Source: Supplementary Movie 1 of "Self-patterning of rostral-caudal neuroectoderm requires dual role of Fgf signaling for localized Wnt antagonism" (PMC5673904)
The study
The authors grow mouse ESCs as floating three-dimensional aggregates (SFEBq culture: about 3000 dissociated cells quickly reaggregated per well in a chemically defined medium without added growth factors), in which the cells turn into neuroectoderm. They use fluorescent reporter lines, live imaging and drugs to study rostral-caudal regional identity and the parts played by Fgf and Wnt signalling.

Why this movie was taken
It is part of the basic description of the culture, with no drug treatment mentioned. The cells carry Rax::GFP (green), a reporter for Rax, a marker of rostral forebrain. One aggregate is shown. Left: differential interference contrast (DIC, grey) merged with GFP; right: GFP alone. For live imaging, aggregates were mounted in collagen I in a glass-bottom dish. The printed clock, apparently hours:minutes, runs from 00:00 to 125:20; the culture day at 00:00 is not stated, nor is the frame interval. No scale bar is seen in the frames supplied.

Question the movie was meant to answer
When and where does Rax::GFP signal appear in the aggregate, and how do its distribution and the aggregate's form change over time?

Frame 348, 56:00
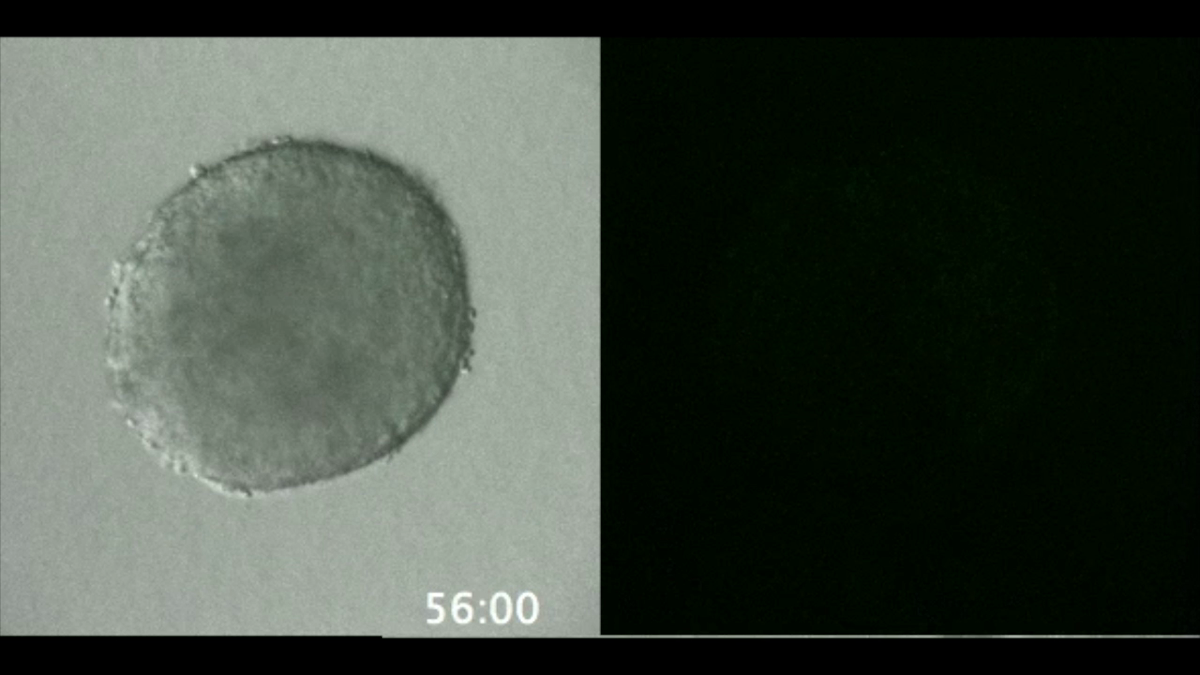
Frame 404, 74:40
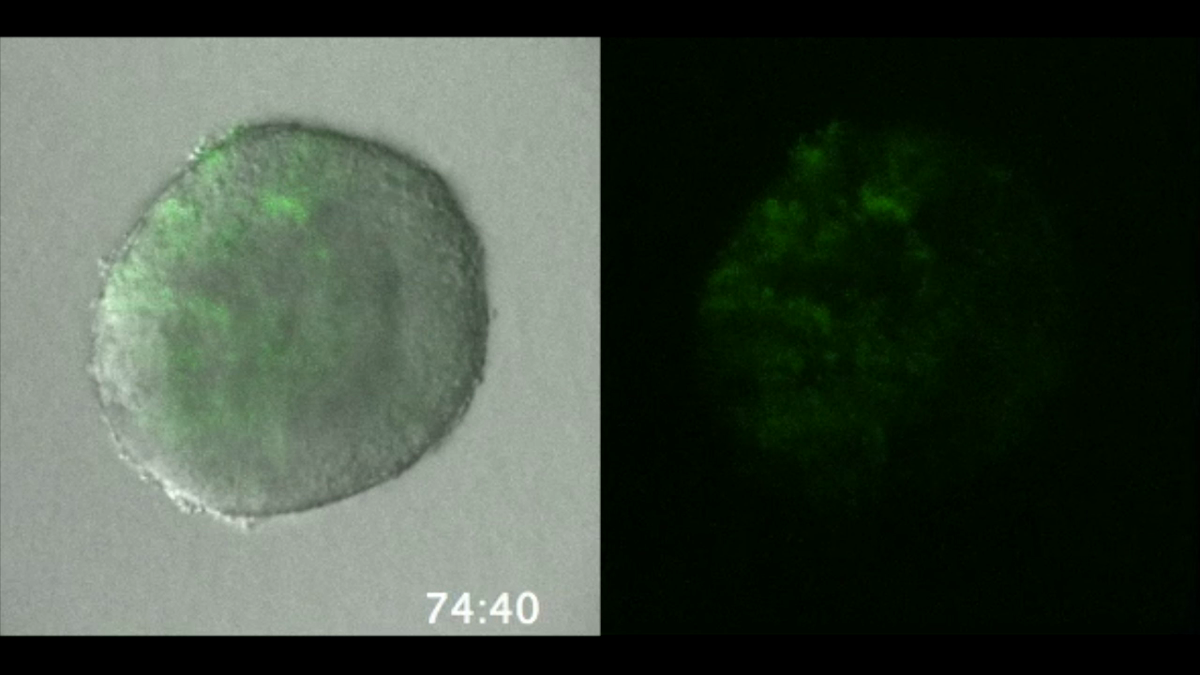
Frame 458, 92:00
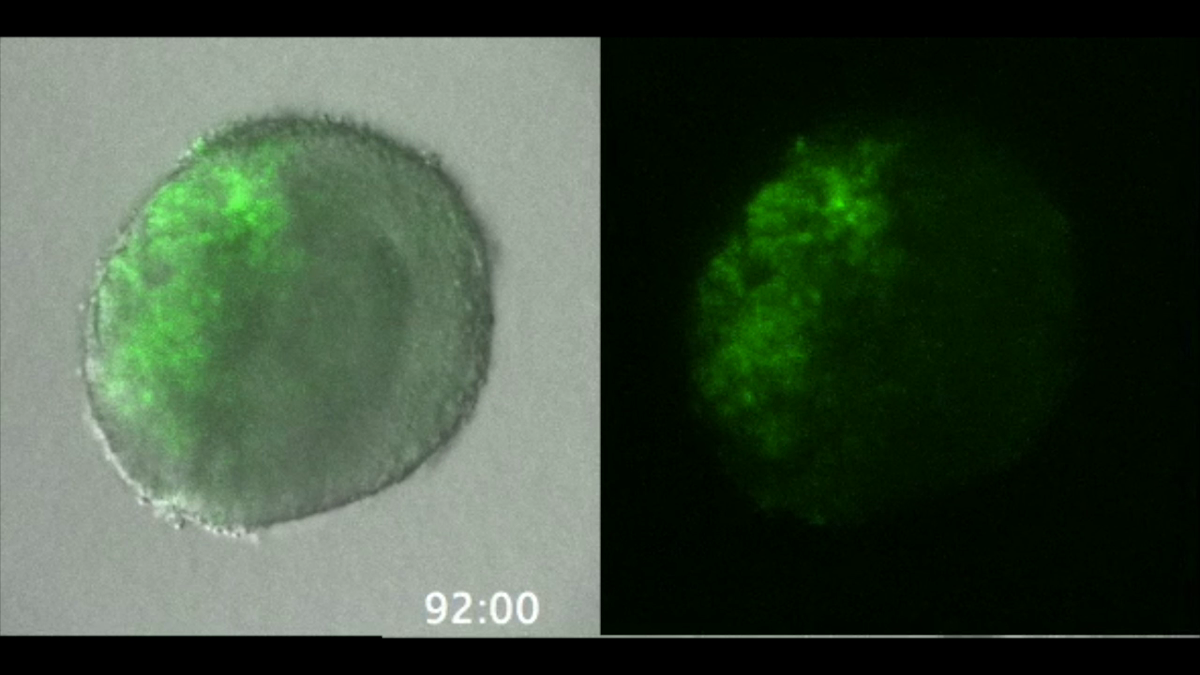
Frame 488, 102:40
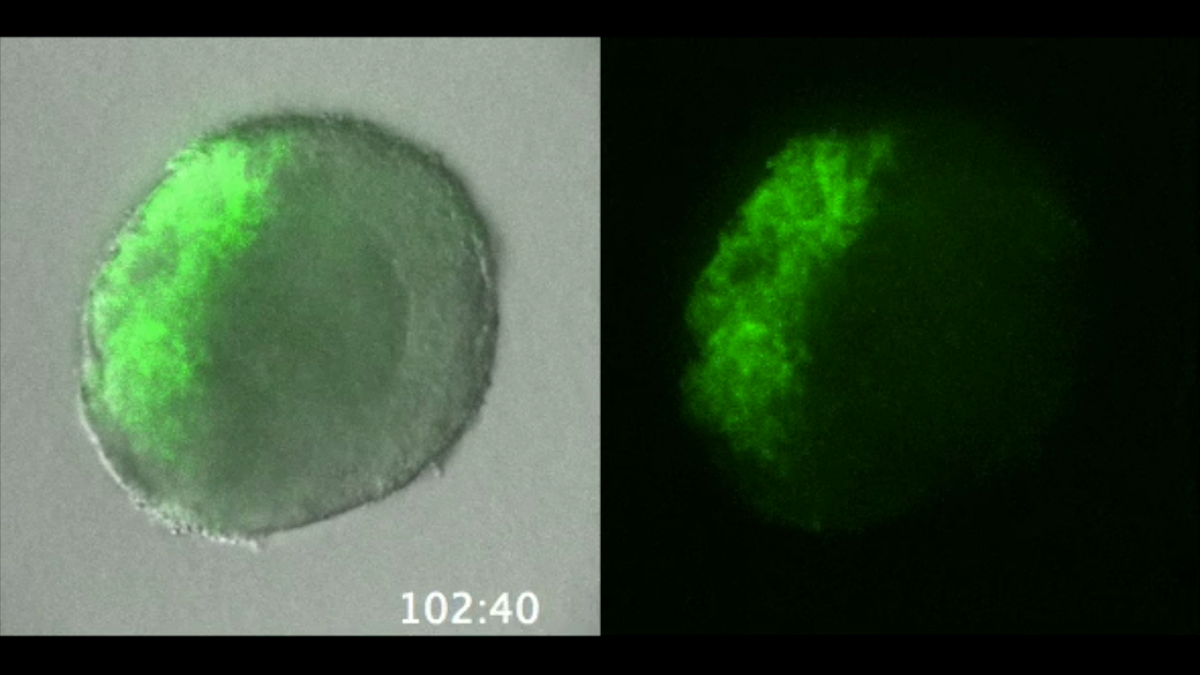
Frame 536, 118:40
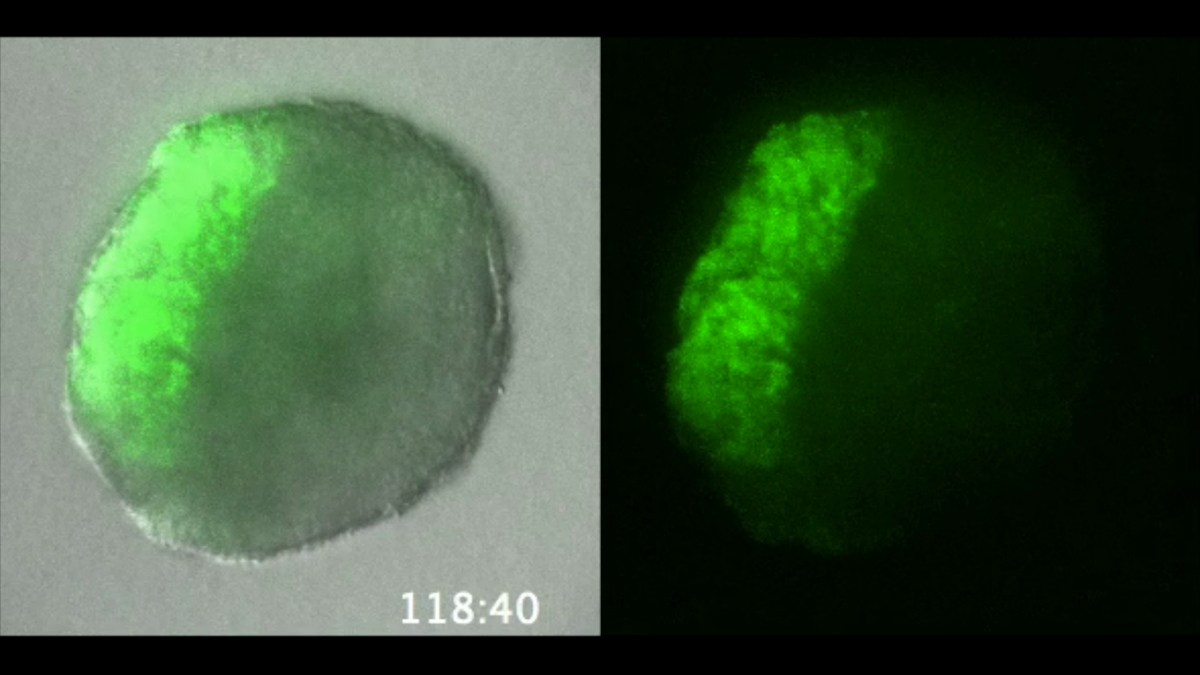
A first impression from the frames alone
The reporter territory narrows after onset: early inner patches disappear while the flank brightens. Seen: at 70:40-83:20 Rax::GFP patches reach well toward the centre. By 92:00-96:00 that inner ground is dark and a dense crescent occupies the flank. Established: GFP normally outlasts transcription, so loss within about 10 h while neighbours brighten is not easily explained by simple shutdown. Inference: positive cells may sort or be drawn into the flank, inner positive cells may die, or cells outside the domain may be repressed and their GFP diluted. Rax would then begin permissively and be refined, rather than being placed precisely from the start. A focus change or overlying out-of-plane cells could contribute.

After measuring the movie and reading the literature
Early forebrain-reporter zone pulls back to one flank
In two balls of mouse stem cells turning into brain tissue, the patchy zone that first lights up for a forebrain gene later pulls back toward one side while brightening; some glowing texture shifts that way, but most of the pattern on the abandoned ground does not reach the final zone.

What cannot be settled comes first. These movies have no z-stacks, nuclear labels, unstable reporter or death marker, so sorting, gene shutdown, death and local tilting out of view are untested. Everything below rests on two aggregates.

Rax marks future eye and hypothalamic forebrain. In Movie 1 its reporter starts as scattered patches over much of the left half and ends as a flank crescent. The narrowing is real: relative area falls from 69,252 to 37,085 px and effective area by 19% between about 77-80 and 101 h, and the inner margin retreats roughly 90-100 um in two middle strips. The wording needs correction. Area above a fixed grey level grows, and raw inner brightness stays flat. What disappears is patch texture (SD 1.42 to 0.77) and excess over the opposite core (7.8 to 2.6). Haze from the bright crescent may fill in, so GFP loss per cell is not shown.

Movement explains a part. Of 142 tracked texture seeds on lost ground, 44 shift at least 20 px flankward, against 0 of 142 in a no-motion control with changing texture; 44 hardly move. Only 45 end inside the final crescent. The shift is concentrated in the middle and upper thirds (21/48, 21/47) and nearly absent in the lower third (2/47). Upper ridges shift and keep contrast; mid-strip ridges shift and fade; most lower ones fade in place. Seeds overlap and are not cells, and real tracks correlate less well than controls.

Movie 5, the only other Rax movie, repeats the narrowing (effective area 59,833 to 50,782) and the mixed behaviour: 22 of 83 seeds shift, 25 of 83 land. Its ridges are less clear: 6 of 21 shift, and only 2 of those stay distinct. The Six3 movies are not comparable.

Rolling of the aggregate remains a live rival, since motion is fastest mid-face. A still lower third and persistent DIC landmarks make it less likely, not excluded.

The source paper comes close: Rax speckles becoming one-sided, Six3 cells gathering into merging clusters, Fgf suppression of Six3 on the other side, and a Fig. 5b kymograph that displays the retreat without comment. Gastruloids show marker gain and loss with motile cells. What is left is the description and measurement of Rax retreat, and the finding that visible in-plane shift does not cover it.

Verdict: a real, repeated observation; the sorting-or-shutdown reading is plausible but unproven; a modest extension of known behaviour.

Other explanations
1. In-place loss only (shutdown and dilution), 15%. For: Movie 1 lower third, 2/47 seeds shift 20 px or more; Movie 5 median 0.8 px in one third. Against: 0/142 and 0/83 in no-motion controls v 44 and 22 seen.
2. Out-of-plane loss (rolling, bending, focus), 20%. For: first tracking shows fastest motion mid-face, -11, -20, -30, -20, 0 px, as rolling would; no z data. Against: the lower third hardly moves; by eye DIC rim debris and right lumen edge persist. My earlier claim of 'opposite movement' in upper and lower strips was wrong: lower ridges move -20 to +8 px, essentially still.
3. Display or haze as whole cause, 10%. For: fixed-threshold area grows and raw inner level is flat. Against: effective area, texture and edge positions change.
4. Pure sorting, 5%. Against: 97/142 and 58/83 seeds on lost ground do not land.
5. Death or other: untestable, included in the remainder.
The premise that fast GFP loss needs special explanation is weakened: net inner signal did not drop.

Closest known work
Nearest, opened: PMC5673904 (the source). Same: speckle then clustering stated for Six3; Rax retreat visible in Fig. 5b. Left as new: describing and measuring the Rax retreat, and showing that in-plane shift covers only part of it.
PMC11607688 (opened, passages): gastruloid T polarisation with aggregate-wide gain and loss plus motile cells; same logic, other marker.
PMC2641000 (opened, passages): Rx-/- and wild-type cells segregate before eye morphogenesis; mutant chimeras, not live; it cites zebrafish Rx3 work (Stigloher 2006, not opened).
PMC4915947 (opened, passages): Rax::GFP local and faint at day 4, static.
PMC4833820 (opened, passages): Rax/Wnt pattern ratios, no Rax retreat found.
PMC13160121 (abstract only): WNT-activated cells segregate to a hemisphere.

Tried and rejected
First title said 'mainly by gathering': withdrawn, since only 45/142 and 25/83 seeds land. The first Movie 5 crop clipped the territory; redone. The claim that lower streaks are slow (-0.3 to -0.4 px/h v margin -6.8) has low coherence, 0.14-0.27, and is now only supporting. DIC core tracking too poor, correlation 0.34-0.5. Front velocities where detection jumped between patches discarded. A link to the timing of the Wnt-reporter pole was not measured and is dropped. Movie 4 (Wnt agonist, no Rax) not opened.

